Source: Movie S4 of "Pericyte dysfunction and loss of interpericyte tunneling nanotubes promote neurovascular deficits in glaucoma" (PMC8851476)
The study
The authors raise the pressure inside one eye of adult mice by injecting magnetic microbeads into the anterior chamber (ocular hypertension, OHT), then use two-photon imaging of the living retina to examine pericytes, capillary diameter and blood flow.

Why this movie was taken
It follows one pericyte and its capillary over several minutes in an anaesthetised NG2-DsRed mouse with OHT. Red is DsRed driven by the NG2 promoter, marking pericytes (labelled arrow). Green is fluorescein in the blood, marking the inside of vessels; red blood cells do not take up the dye and appear as dark shadows. The legend mentions an upstream arteriole; this is presumably the wider vessel, but it is not labelled. An arrowhead in some frames was added by the authors. Single panel, 0.5 frames per second, printed clock 0 to 350 s. Scale bar 10 µm. Weeks after injection are not stated for this movie.

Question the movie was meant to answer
Do the width of the capillary at the pericyte and the blood flow in the vessels change or stay the same during the recording, and where?

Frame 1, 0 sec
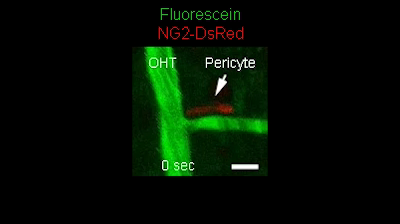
A retinal capillary leaves a wider vessel, presumably its feeding arteriole, and an NG2-DsRed pericyte lies along its first stretch. Endothelial cells line these tubes, and the pericyte sits on their outer surface. In other work, such pericytes contract when their cytosolic calcium rises and relax when it falls, adjusting the capillary's resistance and so the supply of oxygen and glucose to nearby neurons. Because resistance climbs steeply as a tube narrows, and red cells already deform to fit, a small contraction here could slow or stop flow. The movie tests whether this control stays steady in an eye with raised pressure, and whether any change arises at the pericyte or in the upstream vessel.

At the start the capillary is open and perfused. Fluorescein-filled plasma runs continuously from the branch point past the pericyte, in a lumen roughly 5 µm wide with no focal pinch beneath the cell. Dark bands across it are probably red cells passing in file, while oblique streaks in the wider vessel, about 10 µm across, suggest fast-moving cells. One frame cannot establish speed. It also cannot show whether this width is normal, since pressure was raised before recording and the pericyte may already hold some tone.

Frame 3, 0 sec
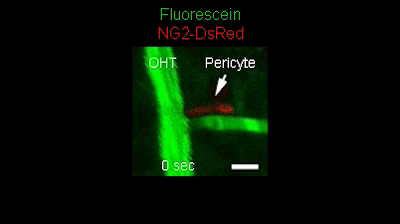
Blood is moving through both vessels while the pericyte holds the capillary at the same width. Under the cell, the dark bands between stretches of labelled plasma have been replaced by a new pattern, as expected if red cells have moved on and others have taken their place. At about one image every two seconds the same cell cannot be recognised twice, so this supports flow without giving its speed or direction.

The capillary mouth is now much dimmer, while plasma farther along stays bright and the lumen beneath the pericyte remains about 5 µm wide. Red cells entering from the wider vessel probably displace the dye there; a slight change in focus could also contribute. One dim image is not evidence that the entrance has constricted. In the wider vessel, a darker lengthwise band now lies beside bright plasma, probably red cells travelling together in a stream, with no clear change in diameter.

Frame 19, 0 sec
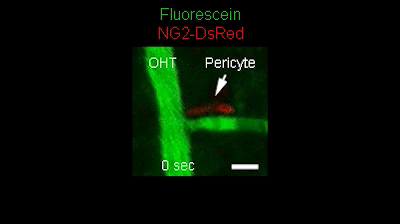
Blood keeps flowing past a pericyte that shows no sign of tightening. A plasma-rich stretch about 13 µm long now fills the capillary beneath the cell, and a darker stretch of similar length, probably several red cells close together, lies farther along. This order has changed repeatedly, with dark stretches also appearing directly under the pericyte and clearing again, so red cells are entering in uneven groups rather than lodging there. Such spacing probably arises as cells and plasma divide at the branch point.

The lumen stays near 5 µm wide whether cells or plasma occupy it, and the pericyte keeps its length and position, so there is no evidence of contraction or relaxation. The capillary mouth is brighter again, which supports transient dye displacement or a focus shift over constriction. In the wider vessel the lengthwise bands have evened out without a change in width, consistent with red cells redistributing in moving blood. The clock still reads zero, so flow rate remains unknown.

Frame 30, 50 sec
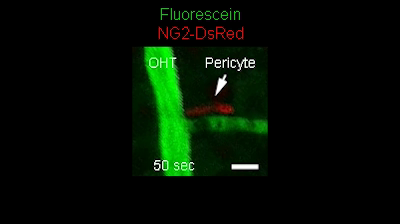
Red cells and plasma still pass a pericyte that has not tightened, although the capillary has just filled with its poorest plasma so far. Through this interval bands of cells and plasma kept replacing one another, and a dark gap near the mouth appeared and cleared, as expected with continued flow. The whole capillary also dimmed and brightened again a few images ago. Now its dye is weak once more, the gap near the mouth has returned, and one or two small rounded shadows lie beneath the pericyte body, probably red cells caught in a dense group. A single image cannot tell dense packing from slower movement, so this is not yet evidence of slowing.

The lumen under the pericyte is still 5 to 5.5 µm wide. The wider vessel stays bright and similar in width, so its plasma supply has not obviously failed.

The clock apparently advances in 50 s steps, so the earlier zeros covered tens of seconds of flow.

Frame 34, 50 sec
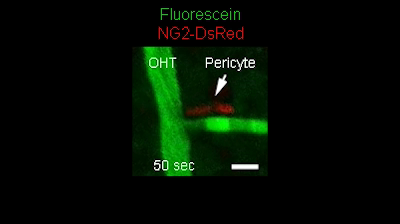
Red cells and plasma pass the pericyte in clean alternation. The dim blood and compact shadows beneath the cell body have been carried away: sharply bounded bands replaced them, and a bright plasma stretch, now about 9 µm long, fills the lumen there with red-cell-rich blood on either side. The lumen remains about 5 µm wide and the pericyte keeps its shape and place, with no sign of contraction.

The capillary mouth is dim again, at one moment showing only a thin strand of dye along the pericyte's side. Red cells crowding in at the branch could leave such a strand, as could a mouth lying slightly out of the focal plane. A short narrow entrance cannot be excluded, but plasma and cells still get through.

The wider vessel has dimmed, especially beside the branch, without clear narrowing. A denser red cell stream or a slight focus shift probably explains this, rather than arteriolar constriction.

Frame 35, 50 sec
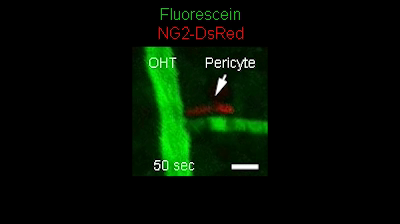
Red cells and plasma are still being exchanged in the capillary while the pericyte shows no contraction. The plasma stretch beneath the cell body is now about 6 µm long, down from 9, and narrow dark gaps break up the blood beyond it, so red cells have entered or regrouped. The lumen there stays near 5 µm wide, and the pericyte keeps its length and position.

The upright, sharp edges of that stretch suggest it moved little while the lumen was being scanned. How long those few lines took is not known, so flow continues but its speed remains unknown.

The first stretch of capillary beside the branch is still dim, with faint dye across much of its width. This fits red cells crowding there or a slightly out-of-focus mouth better than a tight closure. The wider vessel has brightened again without a clear width change, which argues against sustained arteriolar constriction; its ragged edges probably reflect small movements during scanning.

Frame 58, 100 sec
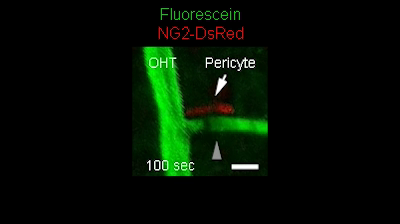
The pericyte has still not measurably narrowed its capillary, and red cells and plasma keep exchanging beneath it. Plasma filled the stretch under the cell, gave way to a dark cluster of red cells near the branch, then returned. Now a narrow dark gap lies upstream of the cell body, with dimmer, probably red-cell-rich blood beyond it and brighter plasma downstream. The lumen remains about 5 µm wide, and the pericyte keeps its length and position.

The capillary mouth has refilled with dye across nearly its full width, with a dark gap just beyond it. This weakens the idea of a lasting narrow entrance and favours red cells displacing the dye, perhaps with some focus shift. The wider vessel dimmed, then brightened, and lengthwise streaks have returned at much the same width, so its supply appears maintained.

The authors' new arrowhead marks the lumen beside the cell body as a place to watch, but the dimming there is not yet constriction: the walls have not visibly drawn together.

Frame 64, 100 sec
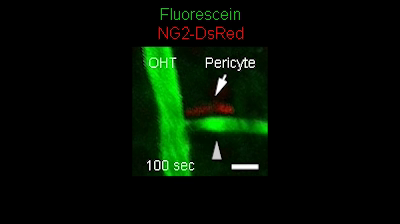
The pericyte is still letting blood through an unnarrowed capillary. Plasma brightened beneath the cell body, gave way to dimmer blood and a dark red-cell gap, then returned as the present stretch, about 8 µm long. The lumen there is still 5 to 5.5 µm across, and the pericyte has not shortened or shifted, so the dimming earlier noted at the arrowhead was red cell traffic rather than early contraction. At one moment the pattern in both vessels stayed the same between images; because the wider vessel matched too, this was probably a repeated image, not a stall.

The capillary mouth dimmed, refilled across most of its width and dimmed again within a few images. It now shows a thin strand of dye on the pericyte side, tapering into the plasma. Such quick reversal fits red cells crowding at the branch, or slight focus movement, better than sustained contraction. The wider vessel stays about 9 to 10 µm wide with shifting streaks, so upstream supply appears maintained.

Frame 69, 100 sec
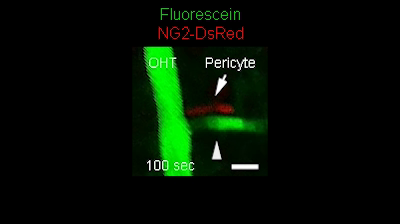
The pericyte still leaves its capillary open, and red cells and plasma keep replacing one another beneath it. Plasma ran downstream from the cell body, shortened to a bright stretch beneath it, then gave way to dimmer blood with a sharp dark gap just beyond, probably clustered red cells. Plasma has now returned beneath and just past the cell body, with dim blood on either side. The lumen is about 5 µm wide, within the usual flicker, and the pericyte has not shortened or moved.

The capillary mouth filled across its width before dimming again, so its entrance is not persistently shut. The wider vessel has meanwhile brightened abruptly and lost its lengthwise streaks without a clear change in width. Fewer red cells there may leave more dyed plasma, but a focus shift could brighten this vessel while dimming the mouth. Either way, its plasma supply has not visibly failed; a single bright image cannot show faster flow or arteriolar dilation.

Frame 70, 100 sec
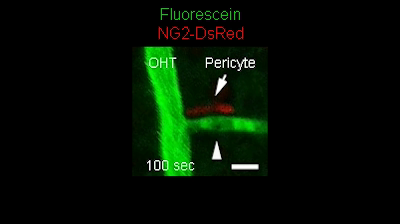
The pericyte is still leaving its capillary open, and blood continues to enter from the wider vessel. The single plasma stretch beneath the cell body has given way to dimmer, probably red-cell-rich blood, with brighter plasma on both sides, one patch near the branch and one beyond the cell body. A small shadow under the cell body, short of the full lumen width, is probably a red cell or part of one. In a single image it does not show slowing or lodging.

The lumen at the arrowhead is 5 to 6 µm wide, no narrower than before, and the pericyte keeps its length and position. The capillary mouth has refilled with dye across most of its width, again arguing against a fixed constriction there.

The wider vessel has lost its uniform brightness and regained lengthwise streaks at about the same width, so the brightening was transient rather than arteriolar dilation. The pericyte beside it has kept the same brightness and position throughout, which makes returning red cells a better explanation than a shift of focus.

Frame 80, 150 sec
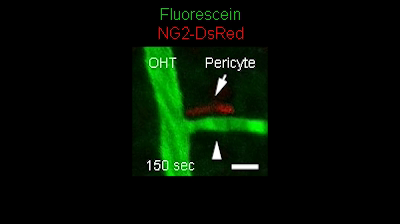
The pericyte has kept the capillary open into the third minute, and blood still crosses the branch point. Plasma filled the lumen beneath the cell body, gave way to dimmer, probably red-cell-rich blood, and returned as a short bright stretch between dark gaps. Now moderately dyed blood lies beneath the pericyte, crossed by a thin dark band, with bright plasma downstream. This turnover shows exchange, not its speed.

The lumen at the arrowhead is about 5 µm wide, slightly under the previous image but within the usual flicker. The pericyte has not shortened or moved, so this is not evidence of contraction. The capillary mouth faded and has now refilled across its width, as expected if red cells displace dye there temporarily.

The wider vessel is dimmer, with dark lengthwise bands beside brighter plasma, probably red cells moving in separate streams. Its width remains about 9 to 10 µm, so upstream constriction is not evident; a focus shift could contribute to the dimming.

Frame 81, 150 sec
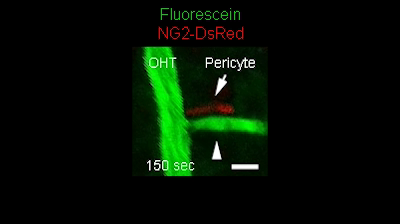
The pericyte still leaves the capillary open, and plasma and red cells keep replacing one another beneath it. Brighter plasma now fills most of the lumen under the cell body and beyond, the thin dark band there has gone, and only a small shadow, probably a red cell, remains just downstream. The lumen at the arrowhead is still about 5 µm wide, and the pericyte has not shortened.

The capillary mouth has faded again while the wider vessel has brightened. Taken over the recording so far these two are only loosely opposed, and the pericyte between them keeps a steady brightness and position, so uneven entry of red cells at the branch is a better explanation than shifting focus. Nothing here supports contraction at the entrance. Streaks in the wider vessel still suggest moving red cells. Its edges are jagged from line-to-line scan offset, so its width, still roughly 9 to 10 µm, cannot reveal a subtle arteriolar change.

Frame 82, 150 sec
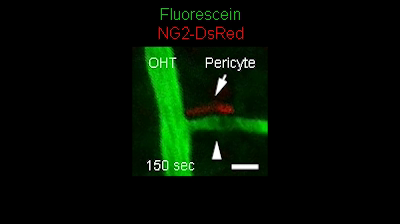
Red cells have probably crowded into the capillary beneath the pericyte, replacing the plasma that filled it. The dye there is now dim and mottled for about 10 µm, with a darker patch under the cell body and a brighter oblique strand beyond it, perhaps plasma squeezed past deformed cells. Plasma is still bright farther downstream, so the dimming is local rather than a loss of dye. Denser or slower red cells could both produce this pattern, and one image cannot separate them.

The lumen at the arrowhead is still 5 to 5.5 µm wide and the pericyte has not shortened, so the cells occupy an open tube and the crowding is not evidence of contraction. Faint dye makes the edges harder to place, so a very small change could be missed.

The wider vessel stays bright, streaked and roughly 10 µm wide, with smoother edges than before. Its supply has not visibly failed.

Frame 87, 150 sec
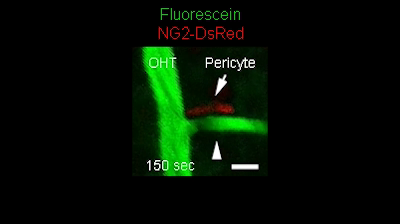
The pericyte still holds the capillary open: the red cells crowded beneath it have cleared, and plasma has returned to a lumen of normal width. The mottled blood gave way to moderately dyed blood with fine oblique shadows, then to a short plasma stretch with dark blood just downstream. A bright stretch about 13 to 15 µm long now runs from beneath the cell body along the capillary. So the crowding was passing traffic, not lodged cells.

With bright plasma marking the edges, the lumen at the arrowhead is about 5 µm wide, as it was when red cells filled it, so neither constriction nor dilation is evident. The pericyte keeps its length and position.

The capillary just inside the mouth is dim again, probably because the next group of red cells is entering. Oblique streaks in the wider vessel still suggest moving red cells, with no clear change in arteriolar width.

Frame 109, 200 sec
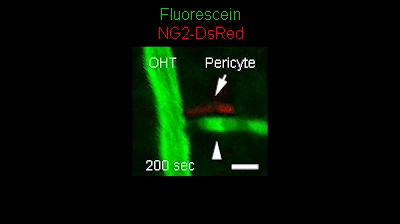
The pericyte still holds its capillary open past 200 s, but red cells are now arriving in longer groups. The long plasma stretch broke into shorter pieces, and dye-free gaps of 6 to 8 µm formed between the branch and the cell body, longer than the 5 to 6 µm seen at most before. One reached almost to the arrowhead and took the mouth almost completely dark. Each cleared within an image or two, so cells were delayed or bunched at the entrance rather than lodged. Now bright plasma about 6 µm long lies at the arrowhead, with dimmer blood just beyond and plasma again downstream.

The lumen under the cell body is still about 5 µm wide, and the pericyte has not shortened, so there is no sign of contraction. A tight closure at the mouth that reopens within seconds is unlikely for a pericyte. Because the pericyte keeps a steady brightness and position while the mouth flickers, red cells probably cause the darkening.

The wider vessel keeps its width within the range of its jagged edges and its streaks persist, so upstream supply appears maintained.

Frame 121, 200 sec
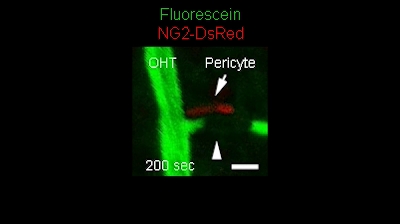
The capillary has narrowed just beyond the pericyte's visible body, and blood in it has then come to a stop. The waist lies about 3 to 7 µm past the end of the DsRed signal. It was about 4.1 µm wide at the start of this interval, and over roughly the last 15 s of flow fell to about 3.5 µm, while the lumen under the cell body stayed near 5 µm and the capillary beyond the waist near 4.8 µm. It narrows whether the plasma is bright or dim, so red cell traffic does not explain it. Contraction of the pericyte, perhaps through processes too faint to see, probably does. In other work capillaries narrow most near pericyte bodies, and blood cells lodge there (PMC10953087).

Red cells backed up as this happened. A dye-free gap of 6 to 9 µm formed between the branch and the arrowhead, cleared once as plasma refilled the tube, then re-formed at 9 to 10 µm. Between one image and the next its front moved some 12 µm downstream, leaving about 18 µm of capillary without dye. Dye enters at the mouth for only about 6 µm. Packed red cells reaching the narrowed stretch could produce this; width inside the gap cannot be measured.

The wider vessel remains bright, streaked and about 9 to 10 µm wide, which points to a local obstruction rather than failed upstream supply.

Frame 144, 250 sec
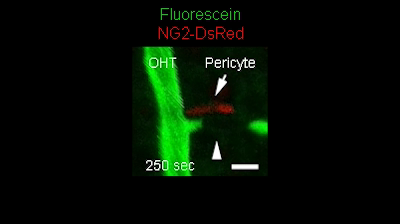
Blood flow through the pericyte's capillary has now stayed blocked for about 45 s, far longer than any earlier red cell gap. About 18 µm of lumen, running past the cell body, still holds almost no dye. The plasma on either side has stopped exchanging: the stub at the mouth still ends about 6 µm in, and the downstream column keeps its edge within about 1.5 µm with no red cell shadows crossing it. Standing columns like these strengthen the case for a stall.

Sustained contraction is the likelier cause, probably with blood cells held up against the narrowed stretch. As the downstream column edges back it enters that stretch, and its tip there is only about 3 µm wide, much as the tube was just before flow stopped, while the column farther on keeps nearly its usual width. The site lies some 6 µm past the visible DsRed body, so thin processes may act there. Jammed cells could also shape the tip, and the width beneath the cell body cannot be read without dye.

The wider vessel remains about 9 to 10 µm wide with streaks that keep changing, so blood is still moving upstream, and arteriolar constriction does not explain the block.

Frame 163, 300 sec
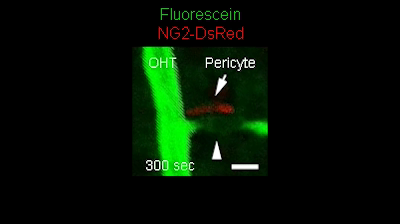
The capillary at the pericyte is still blocked, now for nearly a minute and a half, with no red cell shadows crossing the plasma on either side. The block is not completely static. The plasma stub at the mouth has retreated and become wedge-shaped, while the downstream column has crept back toward the cell body by a similar 1 to 2 µm, so the dye-free stretch has shifted slightly toward the branch as a unit and is still about 18 µm long. The pericyte and wider vessel kept their places, so this is movement of the blood: probably trapped cells being eased backward, which would happen if pressure downstream of the block slightly exceeds that at the branch.

The downstream column now fills the narrowed stretch as a pointed tip about 3 µm wide, widening to normal a few micrometres farther on. This persistent taper at the place that narrowed before the stall supports sustained contraction without proving it.

A faint haze now lies across the gap. The surrounding tissue and wider vessel brightened in the same image, though less than the gap did, so a trickle of plasma is possible but its time of onset is unclear. The wider vessel kept shifting streaks and remains about 10 µm wide, so upstream blood was still moving without arteriolar constriction.

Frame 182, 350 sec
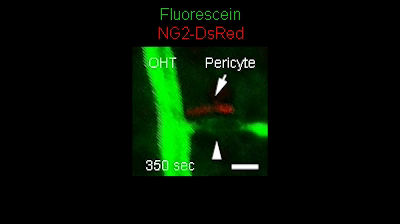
The pericyte's capillary is still blocked as the recording ends, about two minutes after dye disappeared beneath the cell. Plasma is probably seeping into the gap: beside the mouth the faint dye has kept strengthening while the surrounding tissue has not. It extends toward the cell body and partly outlines a dark pocket about 7 µm long, which could be one or more trapped red cells or a white cell. The outline beneath the pericyte is at least 5 µm across, so the tube there is not visibly narrower than when blood was flowing. The narrow place remains about 6 µm past the DsRed body, where the tip of the downstream column is still about 3 µm wide. That column has held its position and no red cell shadows cross it, so effective flow has not resumed.

This arrangement fits blood cells held up in an open tube against a short constriction, with pericyte contraction the likeliest cause. Because the seeping dye is faint and no wall is labelled, a plug that merely shapes the plasma around it is not excluded. The wider vessel keeps shifting streaks at about 10 µm width, so the lasting change is local to the pericyte's capillary, without evident upstream constriction.

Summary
Pericytes wrap capillaries and, in other work, contract when cytosolic calcium rises. Because resistance climbs steeply as a tube narrows, a small contraction can hold up blood cells. Here, an NG2-DsRed pericyte lies along the first stretch of a capillary leaving a wider vessel, presumably its arteriole.

From 0 to about 230 s the capillary stayed open, about 5 µm wide beneath the cell. Red cells and fluorescein-filled plasma kept replacing one another there, and dark gaps cleared each time, although they lengthened from about 190 s. Then, over roughly 15 s, a short stretch just past the visible DsRed body narrowed from about 4.4 µm, its usual width, to 3.5 µm. Red cells backed up, and near 248 s about 18 µm of capillary lost its dye. Flow had not resumed two minutes later, when the recording ended: plasma on either side stood still apart from a slow creep, and faint dye seeped in beside the mouth. The wider vessel kept shifting streaks at about 9 to 10 µm throughout. Pericyte contraction holding up blood cells is the likeliest cause.

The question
Both width and flow changed, and both changes were local. The capillary narrowed by about a fifth, about 3 to 7 µm past the visible cell body, before flow stopped, and its plasma tip there was still about 3 µm wide at the end. The lumen under the cell body stayed near 5 µm until dye left it; the seeping dye later outlined a tube at least as wide. So dye loss at the arrowhead probably marks trapped cells rather than a closed lumen. Upstream, the wider vessel kept a similar width and its streaks kept changing, so blood still moved there.

Cause remains inferred: no calcium or wall signal was recorded, and cells can shape the plasma around them. Flow speed could not be measured, jagged edges hide small arteriolar changes, and one recording without a normal-pressure control cannot attribute this to OHT.

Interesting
1. The narrowing came before the stall and was modest. The waist appeared in several successive images with plasma inside it, so its order is fairly certain. A fall from 4.4 to 3.5 µm would only roughly double local resistance if flow were simple, so the complete stop probably needed cells to lodge. In other work small narrowings let blood cells, especially neutrophils, block capillaries near contracted pericytes (PMC10953087). Labelling red and white cells would show which formed this plug.

2. The dye-free stretch drifted about 2 µm back toward the branch, mostly from about 250 to 310 s, with both its ends moving together. The movement is fairly certain; its cause is not. Pressure from connected capillaries could push trapped cells backward. Tracking labelled cells and imaging the neighbouring network would test this.

3. The waist sits beyond the visible DsRed body, which neither shortened nor moved. Thin contractile processes, or a neighbouring pericyte out of the plane, could grip the tube there; confidence is low. A membrane-labelled pericyte with a calcium sensor, imaged in three dimensions, would tell. Relaxing it, for example by blocking its calcium channels, would test whether the waist reopens.

